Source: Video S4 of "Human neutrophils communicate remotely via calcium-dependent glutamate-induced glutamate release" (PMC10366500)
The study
The authors isolate neutrophils from healthy volunteers' blood, keep them lightly attached to coated coverslips (a semi-suspension), stimulate single cells, and test whether and how neutrophils signal to one another.

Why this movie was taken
It is a drug-treated example from the single-cell stimulation experiments. Cells are loaded with the calcium indicator Fluo-4 (brighter when intracellular calcium rises), shown in false colour from dark blue (low) through green to yellow and warmer colours (high). CPP (10 µM) is in the bath. One cell is stimulated; in this experiment series this is a depolarising current through a whole-cell patch pipette. The red dot marks stimulus onset at the stimulated cell. Single panel; printed clock 0.0 to 95.0 s, 191 frames, so about 0.5 s apart. No scale bar in the frames shown.

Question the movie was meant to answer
With the blocker present, what does the Fluo-4 signal do over time in the stimulated cell and in the other cells in view?

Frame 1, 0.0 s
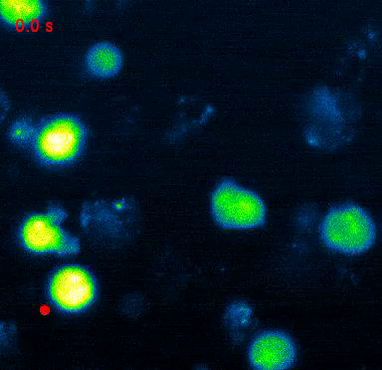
These are human neutrophils, lightly attached and separated by gaps, so any message between most of them would probably have to travel through the bath. In neutrophils generally, cytosolic calcium is kept near 100 nM by pumps and rises when receptors trigger IP3-driven store release and then store-operated entry (PMC2911415); this helps control shape, motility, degranulation and the oxidative burst. Here one cell is depolarised to ask whether its calcium changes and whether its neighbours follow. CPP competes with glutamate at NMDA receptors. Activated human neutrophils release glutamate, and NMDA receptor blockers reduce that release (PMC6796524), so the drug tests whether such receptors carry a signal between cells; if the bath drug were MCPG, metabotropic receptors would be tested instead.

The stimulus marker is already present beside a round, strongly fluorescent cell, so there is no pre-stimulus baseline, and the first frame may not be resting. Three other cells are also bright, the nearest with thin, dim lobes that are probably pseudopods, while the rest are moderate to dim. That spread need not mean unequal calcium, because Fluo-4 brightness also depends on dye loading and cell thickness; each cell must be judged against its own start, and the brightest have less display range left. The faint, patchy bodies are probably poorly loaded, damaged or out-of-focus cells. No response can yet be identified.

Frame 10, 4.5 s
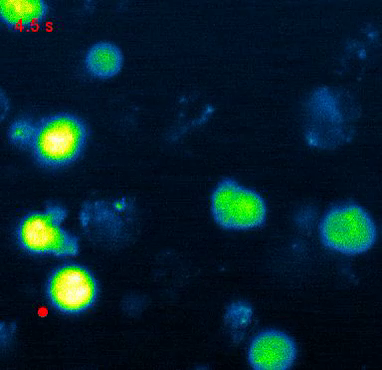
The stimulated neutrophil has not produced a clear calcium transient in these 4.5 s. Its Fluo-4 signal is within about 1% of its start, no more than frame-to-frame flicker. Voltage-gated calcium channels, which make nerve and muscle cells respond within milliseconds, contribute little in neutrophils as far as is known. In non-excitable cells depolarisation also reduces the driving force for calcium entry (PMC7961965), so any rise probably needs slower steps. The cell is bright but only a small part of it is near the top of the display range, so a large jump would not have been missed.

The lobed neighbour brightens slightly, by about 2 to 3%, in its body and most visibly in the lower pseudopod, which fills with cytoplasm toward its tip. Local actin remodelling that moves cytoplasm into the lobe could explain this, but a small calcium rise is also possible. The other neutrophils hold their levels or begin a slow fade of 1 to 3%, which suggests bleaching. No signal has visibly spread, and it is too early to credit the blocker.

The marker stays on throughout, with one small step at about 3 s, which may mean that it was redrawn and need not mean a second stimulus.

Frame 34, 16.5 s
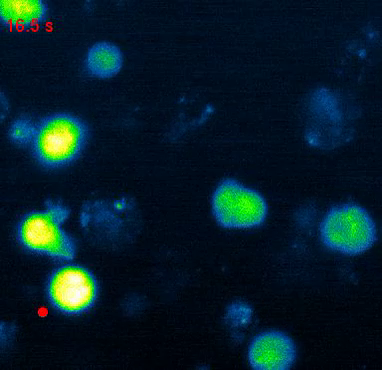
The stimulated neutrophil begins to raise its calcium slowly. Its Fluo-4 signal is flat until about 12 s, then climbs steadily to about 5% above its start by 16.5 s, while its outline hardly changes. A climb over several seconds fits gradual store release or store-operated entry better than a fast voltage-gated influx, but membrane leak at the pipette or extra dye from it could look similar. More of the interior approaches the top of the display range, which will compress the size of any further rise.

The moderate and dim neutrophils do not follow: they fade by about 3 to 13%, probably mostly through bleaching. The bright cell beyond the lobed neighbour also fades slightly, apart from a brief brightening of about 2% at 11 to 14 s that is barely above flicker. This would fit a blocked signal, but it could equally mean that none was sent.

The lobed neighbour reaches about 5% above its start by 8 s, before the stimulated cell climbs, then holds there. It narrows its lower pseudopod from a blunt fan to a point, probably through local actin remodelling. The order of events makes a reply to the stimulated cell's rise unlikely. The point lies near that cell, but this was already an active lobe, so it is weak evidence of attraction.

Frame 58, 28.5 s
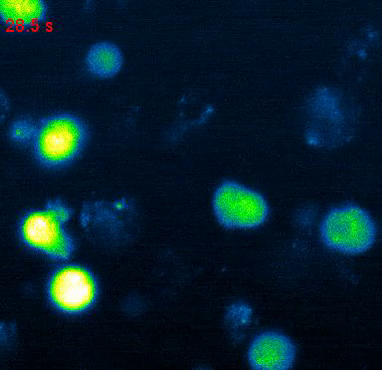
The stimulated neutrophil completes its rise and then holds it: its Fluo-4 signal levels off about 7% above its start by about 21 s and stays there. The marker disappears just after 20.0 s. If that marks the end of the current, the climb stops as the current stops, and the raised level outlasts it, as continued calcium entry or slow clearance would allow. A pipette leak could do the same. The brightest fifth of the interior is close to the display limit, so the rise is probably somewhat larger than it looks.

The lobed neighbour now brightens further in its body, most clearly from about 24 s, reaching about 13% above its start, while the lower pseudopod blunts and the body moves toward its upper lobe, away from the stimulated cell. Its whole-cell signal rises too, so cytoplasm merely gathering in the body does not easily explain it; a calcium rise is likely, though thickening into the focal plane could add to it. The movement weakens the idea of attraction toward the stimulated cell.

The other neutrophils keep fading, by about 6 to 23% since the start, so no general calcium response has spread. The lobed cell is the only clear exception.

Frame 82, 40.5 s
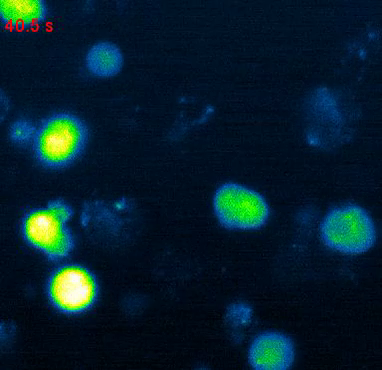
The lobed neighbour probably completes a small, slow calcium transient. Its whole-cell Fluo-4 signal climbs to a peak about 25% above its start at 33 to 36 s, then loses more than half of that gain by 40.5 s. Both pseudopods and the body take part, which favours a cytosolic calcium rise over cytoplasm merely gathering in the body, though shape change may add to it. The decline is much faster than the fading of the round cells, so calcium being pumped back into stores and out of the cell is more likely than bleaching. Adherent, migrating neutrophils are known to produce such transients spontaneously, so the late timing does not show that the stimulated cell triggered it; a signal that escapes the blocker is also possible.

The oval cell across the gap interrupts its fade with a smaller rise, about 5% above its falling trend, from about 28 s to a peak near 33 to 35 s, and falls back by about 40 s. The round cells show no such bump, so the illumination did not change. It may be a weak calcium transient, or a slight thickening of a cell that is also reshaping. Its timing close to the lobed cell's peak could be coincidence.

The stimulated neutrophil keeps its plateau until about 37 s, then starts to dim. The remaining cells only fade.

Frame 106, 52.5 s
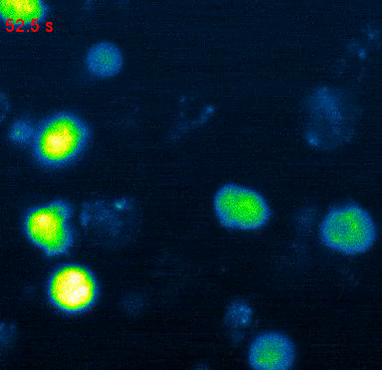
The lobed neighbour finishes its transient and becomes more compact. Its whole-cell Fluo-4 signal, not just its bright core, is back near its starting value by about 50 s, so the decline is not explained by cytoplasm spreading within the plane; falling calcium, with some bleaching, is the simpler reading. The body moves into the notch between its lobes and absorbs the base of the upper one, while the lower pseudopod shortens. Cortical contraction that draws the lobes back toward the body seems more likely than spreading, since the cell's outline shrinks and smooths.

The stimulated neutrophil now loses most of its rise while staying round: by 52.5 s its signal is only about 2% above where it began. Slow calcium clearance would do this, starting some 17 s after the marker vanished. Bleaching contributes, since the round unstimulated cells lose several percent over the same 12 s, so the fall in calcium itself may be smaller.

The oval cell fades again after its small bump, and the other neutrophils show no rise. A delayed wave has not appeared, though this alone cannot show that the blocker prevented one.

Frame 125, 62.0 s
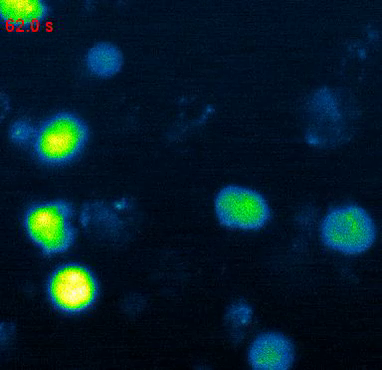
The lobed neighbour redistributes its cytoplasm without a second clear calcium transient. Its upper pseudopod thins and dims, leaving a sharper border with the body, while the brighter cytoplasm fills the base of the lower lobe, whose tip rounds off and whose thin rim extends outward. The core brightness fades only slightly, so this shape change probably reflects local actin assembly and cortical contraction at near-steady calcium. The cell body hardly advances after its earlier shift, which fits probing better than sustained migration.

The stimulated neutrophil stays round and its Fluo-4 signal returns to its starting brightness by about 57 to 62 s. If it bleaches as the distant round cells do, some of its calcium rise could still persist beneath the fade.

The bright neighbour beyond the lobed cell dims faster than before, by about 7% over this interval, while it elongates and pushes out a low bulge on the side away from the dim body beside it. Thinning as it reshapes, a small fall in calcium, or both could explain that step. The other neutrophils fade slowly or hold, so there is still no spreading response about 42 s after the marker vanished.

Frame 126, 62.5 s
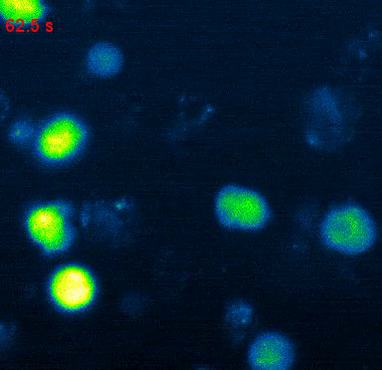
The neutrophils do not visibly change over this half-second. The stimulated cell stays round and near its starting Fluo-4 level, to which it has already fallen back, and the slight difference in its brightest patches is within flicker. Little of its interior is now near the display limit, so saturation would not hide a rapid calcium change.

The lobed neighbour keeps the same arrangement, with bright cytoplasm in the body and the base of the lower lobe and a thin, dim rim facing away from the body. Small differences in its bright core and lower tip are too slight to count as a new calcium rise or a protrusion step. That is expected, since its actin-driven shape changes have so far taken several seconds.

No other neutrophil brightens beyond flicker, so there is still no spreading response. An interval this short adds little to the question of whether the blocker prevented one.

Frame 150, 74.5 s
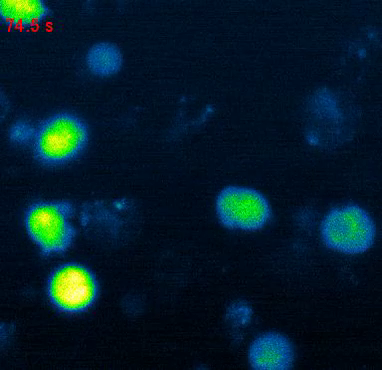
The lobed neighbour draws its thicker cytoplasm back out of the lower lobe, and its body becomes a smoother oval. Bright Fluo-4 signal recedes from the lobe's base, mostly after about 68 s, leaving a thin, dim skirt with a small point on the side nearer the stimulated cell and a blunt bump on the side facing away from the body. Local actin remains probably keep this rim spread while cortical contraction pulls cytoplasm inward. The filling of the lower lobe noted at 62 s was therefore temporary, and the body hardly shifts. The core dims slightly without a new calcium rise.

The stimulated neutrophil stays round. Its signal holds near the starting level until about 69 s, then falls to about 5% below it by 74.5 s. Falling below the start is what continuing bleaching of a cell whose calcium has largely recovered would give, but loss of dye into the pipette, if it is still attached, could do the same.

The other neutrophils fade slowly or hold, so no delayed calcium response has spread by 74.5 s.

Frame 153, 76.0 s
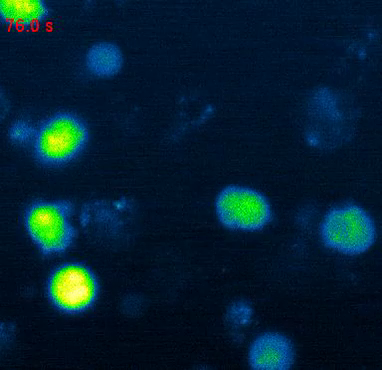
The neutrophils stay essentially steady over these 1.5 s. The stimulated cell remains round and just below its starting Fluo-4 level, with no sharp step. Its brightest signal lies in two main patches separated by a slightly dimmer band, in the same places as at the start of the movie. They could be lobes of its segmented nucleus, since Fluo-4 in the nucleus often outshines that in the cytoplasm. Without a nuclear marker this is a guess; uneven thickness or granule-rich regions that exclude dye would also fit.

The lobed neighbour keeps its oval body and thin, dim skirt, so the cytoplasm it withdrew has not flowed back, and its small bright core shows no new calcium rise. The oval cell across the gap brightens by about 2 to 3%, which over so short a time is hard to separate from flicker. The other neutrophils do not clearly change, so there is still no spreading response.

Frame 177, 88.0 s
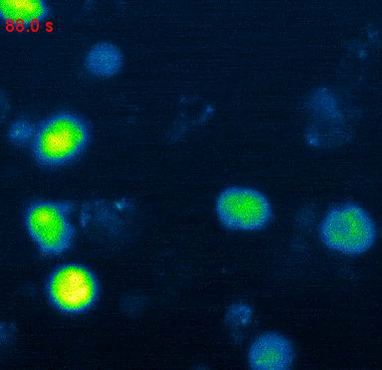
The stimulated neutrophil keeps losing Fluo-4 signal, falling from about 6% to about 12% below its start while the cell stays round. Over the same 12 s the bright neighbour and the right-hand round cell hold level, while the lobed cell and the small round cell fade by similar amounts. Bleaching alone therefore does not account neatly for its decline, and slow calcium clearance or dye loss could add to it. Its brightest patches become fainter but keep their places, so the guess that they mark nuclear lobes still stands.

The oval cell across the gap shows a second small bump, about 4% above its trend and peaking near 77 s, then falls back by about 82 s. As with the one near 34 s, this may be a weak spontaneous calcium event or a change in thickness.

The lobed neighbour has largely settled. Its body keeps its place, and a little cytoplasm seems to taper back into the base of the lower skirt, whose small point becomes blunter. Actin probably still adjusts this rim, without a new calcium rise.

No response spreads about 68 s after the marker vanished. That agrees with a blocked signal but cannot prove one.

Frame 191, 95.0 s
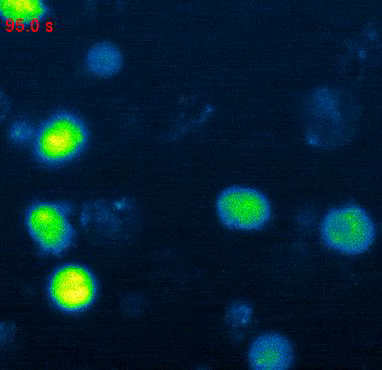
The stimulated neutrophil ends the recording about 15% dimmer than it began, so its earlier rise in Fluo-4 signal was temporary. It still fades by about 3% over these last seconds while most other cells hold level, which suggests slow calcium clearance or dye loss besides bleaching. Its brightest regions remain an upper and a lower patch with a dimmer band between them. Their constancy makes a segmented nucleus plausible, though unproven.

The lobed neighbour changes little: its body stays a long oval, perhaps with slightly more cytoplasm in the base of its skirt, while its bright core shrinks slightly. Redistribution at near-steady calcium, probably driven by actin and cortical tension, explains this better than a new transient.

The other neutrophils end at their lowest levels or near them, without a late rise. With the blocker, this movie therefore shows a slow, temporary rise in the stimulated cell, one late transient in the lobed neighbour and small bumps in the oval cell, but no spreading response. Only comparison with untreated cells could show whether the drug prevented one.

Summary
Neutrophils keep cytosolic calcium low with pumps and raise it through store release and calcium entry, while actin and cortical tension shape the cell. The stimulated neutrophil showed no fast transient. Its Fluo-4 signal stayed flat until about 12 s, climbed slowly, and levelled off about 7% above its start by about 21 s, just as the marker vanished (after 20.0 s). It held until about 37 s, fell back to its starting brightness by about 57 to 62 s, and ended about 15% below it. The moderate and dim cells fade from the start, losing about a quarter to a half in the round ones, so bleaching is substantial and the true rise was probably larger and longer than it looks. Store-operated entry, slow release or pipette leak could each explain the climb.

The lobed neighbour was slightly brighter by 8 s, brightened again from about 24 s and peaked at 33 to 36 s at about 25% above its start. It recovered by about 50 s while its body shifted about a quarter of a cell diameter, away from the stimulated cell, and drew in its lobes to become a smoother oval. The oval cell across the gap showed small bumps of 4 to 5% near 34 and 77 s. The bright neighbour flickered by about 2% near 12 s. No other neutrophil rose.

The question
With the blocker present, the stimulated cell's signal rises slowly and modestly (12 to 21 s), holds, then declines from about 37 s. The lobed neighbour shows one late, probable transient. The oval cell's bumps are too small to be sure they are calcium. The rest fade, so no general response spreads.

The study's other recordings give context. In the apparently drug-free example (Video S3 by file order), nearly all cells in view brighten, many two- to sixfold, over about 20 to 70 s. In the example that should contain MCPG (Video S5), at least four other cells brighten by half or more. The weak response here therefore agrees with NMDA receptors carrying the signal, and with this being the CPP movie. It does not prove it. Each is a single recording of different cells, the drug-free field already drifts upward early, and its stimulated cell rose about sixfold against 7% here. This cell started bright, with less display range and no baseline, so it may also have sent a weaker signal. The lobed cell's transient could be spontaneous or carried by another messenger; clustering zebrafish neutrophils, for example, pass on calcium signals through connexin-43 and ATP (PMC7372224).

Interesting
1. The lobed neighbour's probable calcium transient coincides with most of its body shift and precedes the drawing-in of its lobes. Calcium might promote contraction or loosen adhesion, or both might be coincidental. Confidence is low, from one event. A ratiometric dye with an actin marker, with and without BAPTA buffering, would separate calcium from thickness and test dependence.

2. The oval cell loses its pointed corner between 0.0 and 62.0 s and rounds slightly, with a small Fluo-4 bump near 34 s on the way. Its remodelling began before the bump, so it probably does not need a rise, but thickness change could also have made the bump. I am confident of the shape change, less so of the calcium. Ratiometric imaging, with actin or myosin inhibitors, would test this.

3. The stimulated cell's brightest patches keep their places throughout, perhaps marking nuclear lobes where Fluo-4 is brighter; the right-hand round cell has a similarly stable curved band. Confidence is low to moderate; thickness or granules could also explain them. A live nuclear stain and confocal sections would decide.

